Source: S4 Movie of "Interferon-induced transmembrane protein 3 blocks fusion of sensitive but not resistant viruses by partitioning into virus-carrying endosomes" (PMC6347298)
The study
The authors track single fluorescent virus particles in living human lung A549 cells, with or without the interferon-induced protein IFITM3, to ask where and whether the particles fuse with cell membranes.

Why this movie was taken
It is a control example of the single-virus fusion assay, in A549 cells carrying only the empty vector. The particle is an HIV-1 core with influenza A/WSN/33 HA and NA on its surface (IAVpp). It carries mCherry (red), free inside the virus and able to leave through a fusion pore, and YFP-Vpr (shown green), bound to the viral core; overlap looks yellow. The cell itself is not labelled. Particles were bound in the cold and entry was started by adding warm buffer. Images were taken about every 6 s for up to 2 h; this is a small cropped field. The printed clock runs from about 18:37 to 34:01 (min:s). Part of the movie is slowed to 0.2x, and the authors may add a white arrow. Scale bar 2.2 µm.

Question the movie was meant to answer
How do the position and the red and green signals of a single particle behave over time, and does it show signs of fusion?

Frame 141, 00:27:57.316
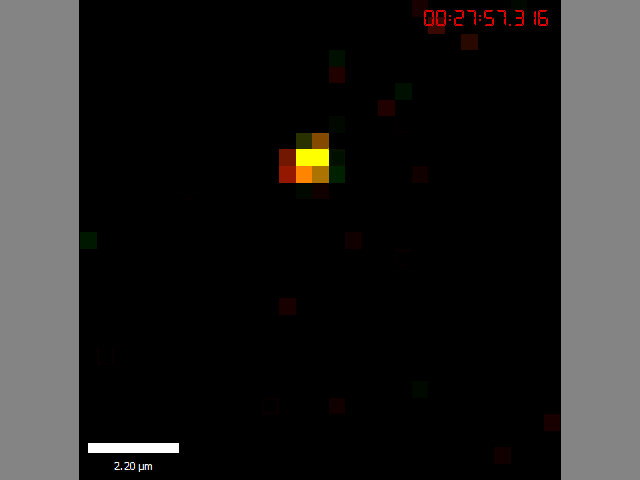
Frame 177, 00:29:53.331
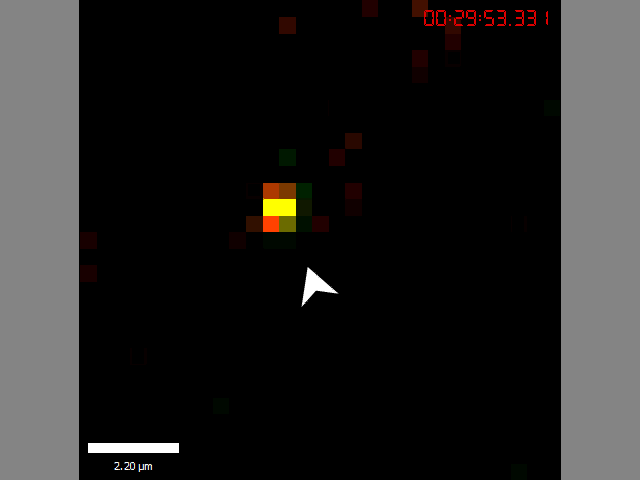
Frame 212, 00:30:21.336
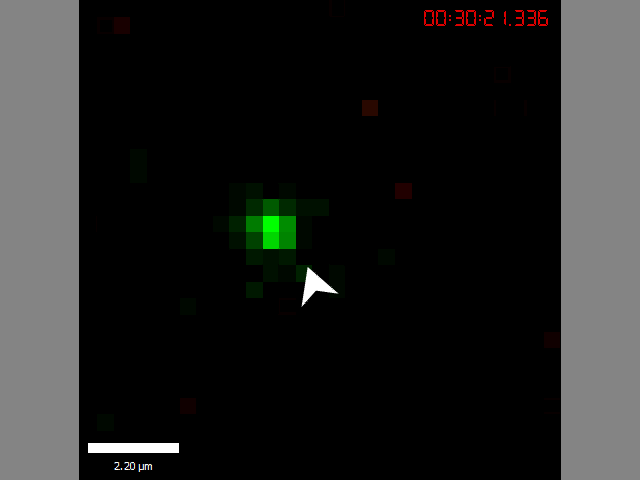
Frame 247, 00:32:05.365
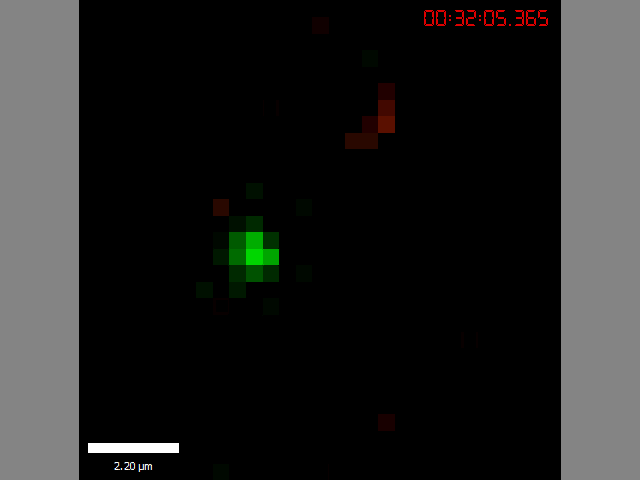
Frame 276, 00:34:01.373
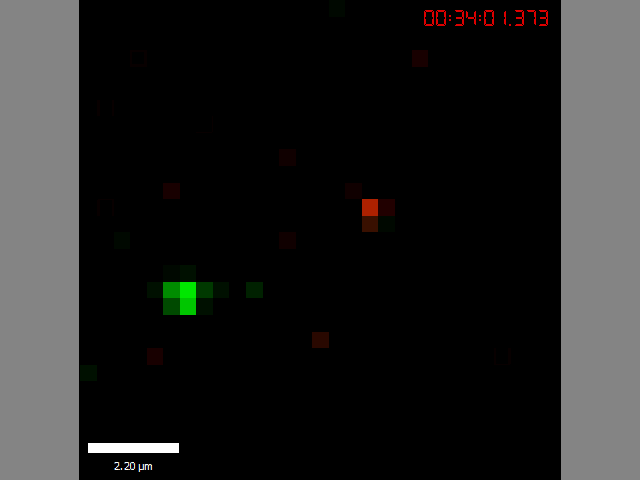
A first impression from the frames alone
YFP-Vpr brightens one or two time points before mCherry leaves, suggesting a small pore before the large one. Seen: by my notes, YFP-Vpr rises by about a third from 30:01 while mCherry stays full at 30:01 and 30:05. mCherry is gone at 30:09 (frame 197) and YFP-Vpr stays bright. Known: YFP dims in acid, and in related HIV-core viruses YFP recovers when a pore returns the interior to cytosolic pH (PMC3739801). Inference: protons passed through a narrow pore about 4 to 8 s before it admitted mCherry, so pore widening would be a separate, timed step. A second explanation is possible. mCherry can accept energy from YFP in a crowded virion, so an early leak hidden by mCherry saturation could brighten YFP without any pH change. Limits: one event, one or two time points, partly saturated pixels, and other influenza pseudoviruses kept their interior unquenched before fusion (PMC10406333).

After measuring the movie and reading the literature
Viral core brightens just before virus empties
In one influenza-coated test virus the core label grew brighter one image (4 s), perhaps two, before the free red protein was gone, but one event imaged this slowly cannot show whether a narrow pore opened first.

The small-pore claim needs tests that these files do not allow: the order of the colour channels, unclipped traces, many aligned events, faster imaging and a pH-insensitive core label. What follows concerns one event.

When a virus fuses with an endosome, a pore joins its interior to the cytosol. Free mCherry should leave, while YFP-Vpr stays on the core for a while and responds to pH. The first reader saw YFP brighten one or two images before mCherry vanished.

The brightening is there, firmly for one image. After removing repeated frames and the green component of the orange-red colour used for mCherry, YFP is about 1.3 times baseline at 30:01 and 1.45 times at 30:05. Displayed mCherry is unchanged at both and gone at 30:09. None of 100 earlier time points reaches the 30:05 value, but two reach 30:01; no neighbouring pair matches both. The dim rim of the spot rises in YFP but not in mCherry, which argues against focus. After mCherry loss YFP reaches about 1.8 times baseline, then declines.

The authors' trace of this particle shows the jump, seemingly beginning about one sample before the red drop, although the text calls YFP relatively constant.

Brightening at fusion is ordinary: the same laboratory reported it for avian retrovirus pseudoviruses and attributed it to slightly less acid cytosol. A lead is also known: in Lassa pseudoviruses with this label, YFP recovery can precede mCherry loss by seconds to minutes, read as a small pore that later widens. The source paper itself shows one Lassa particle with both labels bright one image before mCherry loss (Fig 6A). Only the influenza case would be new.

Several results count against it or leave it open. Two of three usable movies show no lead: S7, and S10, where YFP goes from dark to bright in the same 8 s interval in which mCherry disappears. S6 rises in the last one or two images, but 6 of 39 earlier points were as high. S8 and S9 could not be measured at fusion. The colours are taken with separate filters over Z-stacks, so if mCherry is exposed first, one fast opening between exposures gives the 30:05 image, leaving only the weak 30:01 point. Clipping could hide an early partial mCherry loss. Energy transfer is less likely, since a control for a related label excluded it, though as data not shown.

Seen: YFP up with displayed mCherry unchanged, in one event, for one firm and one weak time point. Untested: cause and mechanism. I put a true small-pore stage in this particle at 0.25, and make no claim about influenza pseudoviruses in general.

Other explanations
1. Channel order plus chance (about 0.45): Z-stacks are taken with separate filters. If mCherry is taken first, a pore opening between exposures gives bright YFP and full mCherry in one time point. That explains 30:05; 30:01 is a height 2 of 100 baseline points reach. The order is not stated in the passages read. Against: 0 of 99 baseline pairs match both points.
2. Focus, depth or motion (about 0.15): isolated YFP highs occur at frames 102, 117, 149, 156. Against: mCherry does not change with YFP, and YFP stays high after loss.
3. Early, clipped mCherry loss relieving energy transfer (about 0.1): clipping leaves it open. Against: the mCherry ring does not fall, and the lab reports that a control excluded FRET for a related label, data not shown (PMC3739801).
4. Red bleed-through into green display: real, but wrong sign, since it hides part of the rise. Rejected.
5. Recovery from strong earlier acidification: not supported; the paper classes IAV fusion as Type I, without YFP quenching, and PMC10406333 sees no quenching in IAVpp. A small pH step would suffice.

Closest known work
Nearest: PMC9410554 (opened). Same label; a fraction of LASVpp events in DF-1 cells show YFP dequenching several seconds to minutes before mCherry loss, read as a nascent pore that later widens past about 4 nm. Same order of signals and same logic; differs in glycoprotein, cells, and a strong earlier acid quench. Left as new: only its possible occurrence in an influenza HA/NA pseudovirus without prior quenching, on one event.
PMC10406333 (opened): slight mCherry delay after YFP dequenching for an arenavirus pseudovirus (S2 Fig); IAVpp not quenched, no IAVpp lead in the passages read.
PMC4625717 (opened): YFP-Vpr rises with mCherry loss in ASLV pseudoviruses, attributed to slightly higher cytosolic pH, then decays; no lead described in the passages read.
PMC3739801 (opened): YFP rise coincident with iCherry loss; pH reading; FRET control.
PMC3974867 (opened): IAVpp single-particle fusion, YFP as reference; no lead in the passages read.
PMC3024281 (opened): long-lived small ASLV pores seen by slow content release.

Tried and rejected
Counting slow-motion repeats as data: rejected. Bleed-through as cause: rejected, wrong sign and insensitive to coefficient. Early widening of the YFP spot as a second sign: 2.2 SD at 30:05, but width follows intensity (r 0.45), so not independent. S9 track: lost particle. S8: viewed, not measurable at fusion from the frames sampled. Other movies as confirmation: 2 of 3 went against and S6 lies within its own noise.

